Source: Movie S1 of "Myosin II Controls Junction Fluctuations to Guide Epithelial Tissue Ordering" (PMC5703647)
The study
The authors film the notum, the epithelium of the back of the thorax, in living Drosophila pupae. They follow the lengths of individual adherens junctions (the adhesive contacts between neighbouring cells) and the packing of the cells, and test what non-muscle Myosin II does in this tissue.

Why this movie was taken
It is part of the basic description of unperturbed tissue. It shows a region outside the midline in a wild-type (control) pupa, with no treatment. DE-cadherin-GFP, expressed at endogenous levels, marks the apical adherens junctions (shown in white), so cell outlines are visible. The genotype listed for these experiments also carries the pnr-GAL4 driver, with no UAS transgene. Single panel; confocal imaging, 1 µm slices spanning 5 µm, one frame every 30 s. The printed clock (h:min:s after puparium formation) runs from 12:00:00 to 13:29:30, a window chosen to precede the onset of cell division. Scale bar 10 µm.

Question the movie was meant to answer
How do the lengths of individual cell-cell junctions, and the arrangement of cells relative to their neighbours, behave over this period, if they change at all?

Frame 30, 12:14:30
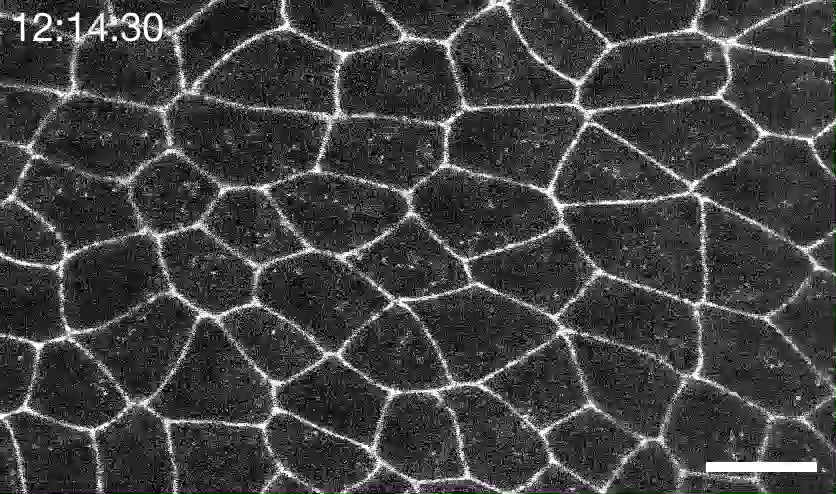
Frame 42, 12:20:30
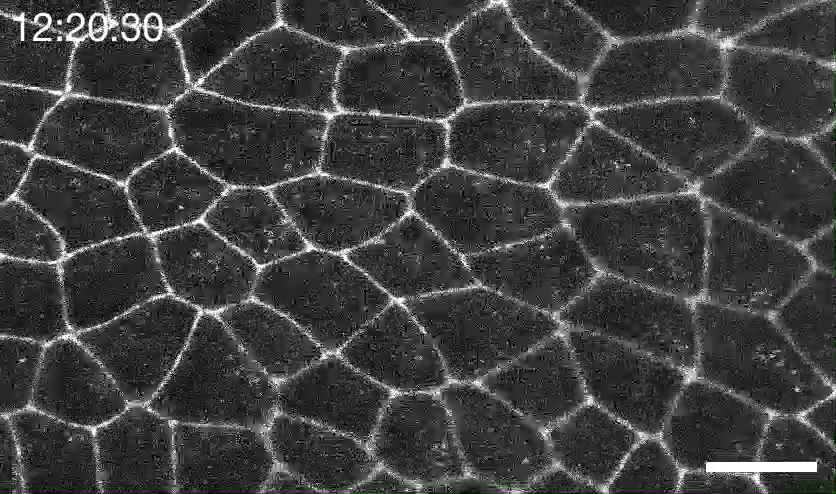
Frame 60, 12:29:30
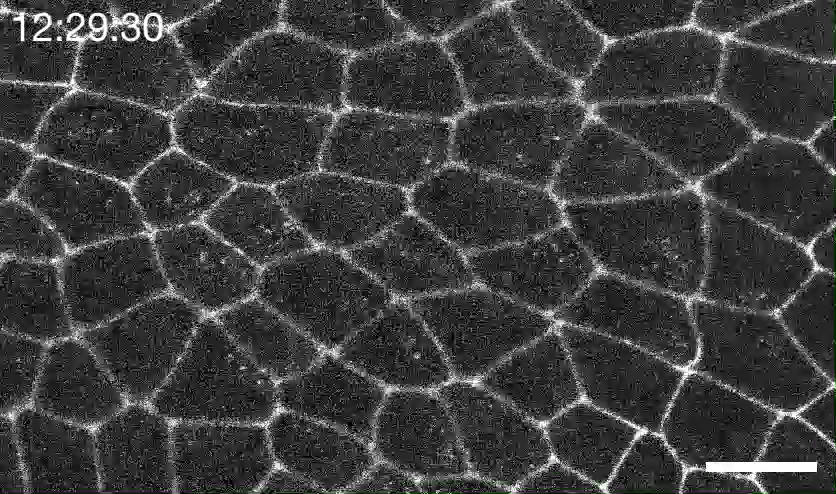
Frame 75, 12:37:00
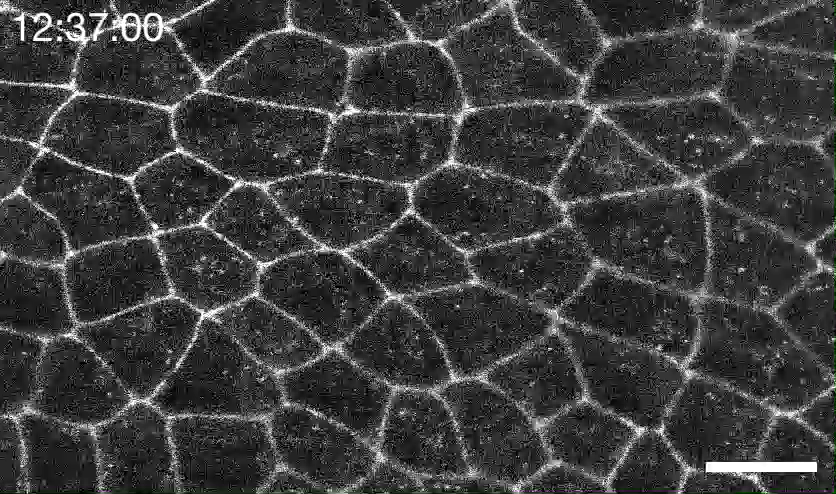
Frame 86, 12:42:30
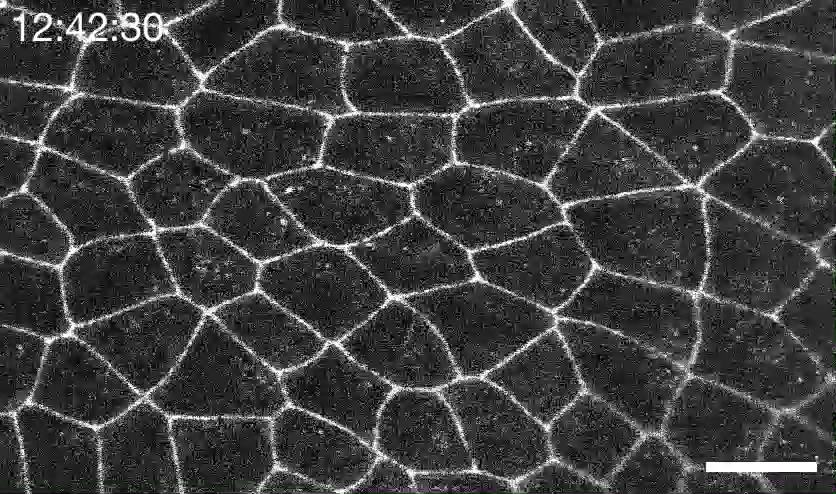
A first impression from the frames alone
A contact opens, grows to nearly 2 µm and shrinks away before the cells exchange. Seen: the contact grows from about 0.6 µm to nearly 2 µm by about 12:30-12:37, collapses by about 12:41:30, and a perpendicular contact opens within three to four minutes and reaches about 2 µm by the end. Inference: the path to this exchange is not one-way shortening. It began from a contact that had recently been lengthening, so current length or direction poorly predicts fate. That fits large fluctuations better than steady programmed shrinkage, though one site cannot decide.

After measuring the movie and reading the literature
A cell contact grows, collapses, then neighbours swap
In the resting fly back epithelium, one tiny contact between two cells grew from almost nothing to about 2 µm, shrank away within about 12 minutes and was replaced by a lasting contact between the other two cells, an unusually large example of the length fluctuation that the source paper already describes.

Two limits come first. This movie has no Myosin or tension signal, so the cause is untested. And a memoryless random walk at the tissue's average step size does not reproduce this site: it gave no comparable prior growth and slower shortening.

The event itself is real, at one site in one pupa. Cells were tracked through all 180 frames. At 12:03 four cells met at an unresolved point. The upper and lower cells then built a contact that reached 2.04 µm at 12:29:30, against frame-to-frame scatter of 0.07 µm. It shrank and was gone by 12:42, when the left and right cells made contact, lasting to the end at about 2.1 µm. Raw crops agree. Movie S2 shows it too, but is the same pupa. The first reader's timing needs correction: the contact was already 1.3 µm at frame 30, and the new contact opened almost at once.

Is growth before loss general? In this movie 4 of 6 exchanges found had grown by at least 0.5 µm beforehand; 2 of 6 had not. In the last ten minutes, however, 4 of 6 shortened on at least 90% of steps; the random walk does so in 40% of cases, so this does not show a programme.

Fluctuation remains the best account (about 70%). Of 91 persistent contacts, 5 rose as much within 26 minutes, and successive 5-minute steps were uncorrelated. Against it, only 1 of 91 fell as fast, and this site is more mobile than the 95th percentile. A locally driven contraction is therefore not excluded (about 20%). The left and right cells may also have touched before filming, making this a return.

The added claim that length and direction poorly predict fate is only partly right. Over all contacts length predicts loss well (AUC 0.94-0.97). Among short contacts, recent rate predicts loss over 5 minutes (0.87; 4 events) but hardly over 20 (0.57; 6 events). In favour of the claim, length predicts less among short contacts than a random walk would give (0.84 against 0.91-0.99), perhaps through vertex blur.

The source paper already reports the main point: lengths fluctuate, some pass through zero, four-way points often revert, and exchanging contacts do not differ from others. Figures 2A and S2C-E plot nearly this trace; Figures 4, 5 and 7 address Myosin.

Verdict: a clean, unusually large example of a published result. Low interest.

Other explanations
1. Locally driven contraction in the last 12 min, distinct from background fluctuation, about 20%. For: the collapse is faster than the matched walk and than 90 of 91 persistent contacts; Myosin rises precede shortening in the paper. Against: the site was selected for being striking; the 53-62 exchange falls by a similar amount (2.06 against 2.31 µm in 12 min, both including growth of the new contact); the paper finds no speed difference between exchanging and other contacts. No Myosin channel here.
2. Reversible exchange caught mid-cycle: left and right cells touched before filming. For: flicker of the other contact at frames 5-7 and unresolved vertex. Against: frame 1 reads as the first contact at 0.5 µm, about vertex blur. About 30% as a description; compatible with either cause.
3. Neighbouring contacts trading length. 63-75 goes 4.9, 3.8, 5.3 µm and 54-63 goes 8.8, 7.5, 8.8 µm as the contact grows and collapses, but 54-58 and 58-75 change little, so it is two of four neighbours. A geometric component, as in Fig. 2G, not a separate cause.
4. Focus, codec or segmentation artefact, under 3%: seen in raw crops and in the separate Movie S2 encoding, about 20 px against about 1 px scatter. Topology below about 0.54 µm (frames 1-15) is uncertain.

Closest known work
Nearest: PMC5703647 (opened; source). Same tissue, same movie, same conclusion, with population data from four nota. What is left as new is only the measured trace of this one site and a 4-6 event estimate of how long direction predicts loss.
PMC11500814 (opened, passages): vertex model with tension remodeling and loss of mechanical memory; reversible, stalled and completed exchanges; cites the source. Theory.
PMC8211246 (opened, passages): vertex model with T1 delay; edges flip back and forth before settling. Theory.
PMC10156166 (abstract only): active T1s from tension-Myosin feedback, a directed mechanism.
PMC5711895 (abstract only): larger junction fluctuations in crb-deficient pupal wing.

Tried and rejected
The template fit gave lengths but not orientation; its first version returned nothing. The first segmentation was over-split and replaced by region merging. The first predictor looked ahead and double-counted events; redone with trailing averages and six unique events, then with resampling by junction and a random-walk null. The null assumes one step size for all contacts and slightly understates short steps (0.16/0.30/0.45 against 0.18/0.33/0.45 µm at 2/5/10 min), so it may be too strict. The event finder is conservative (0.0006 exchanges per junction per min against the paper's 0.00085). The near-zero-then-regrown list includes newly born contacts and was not used as a count. My earlier statement that all six exchanges were below their peak by 10 min before is dropped: two were within noise of it.

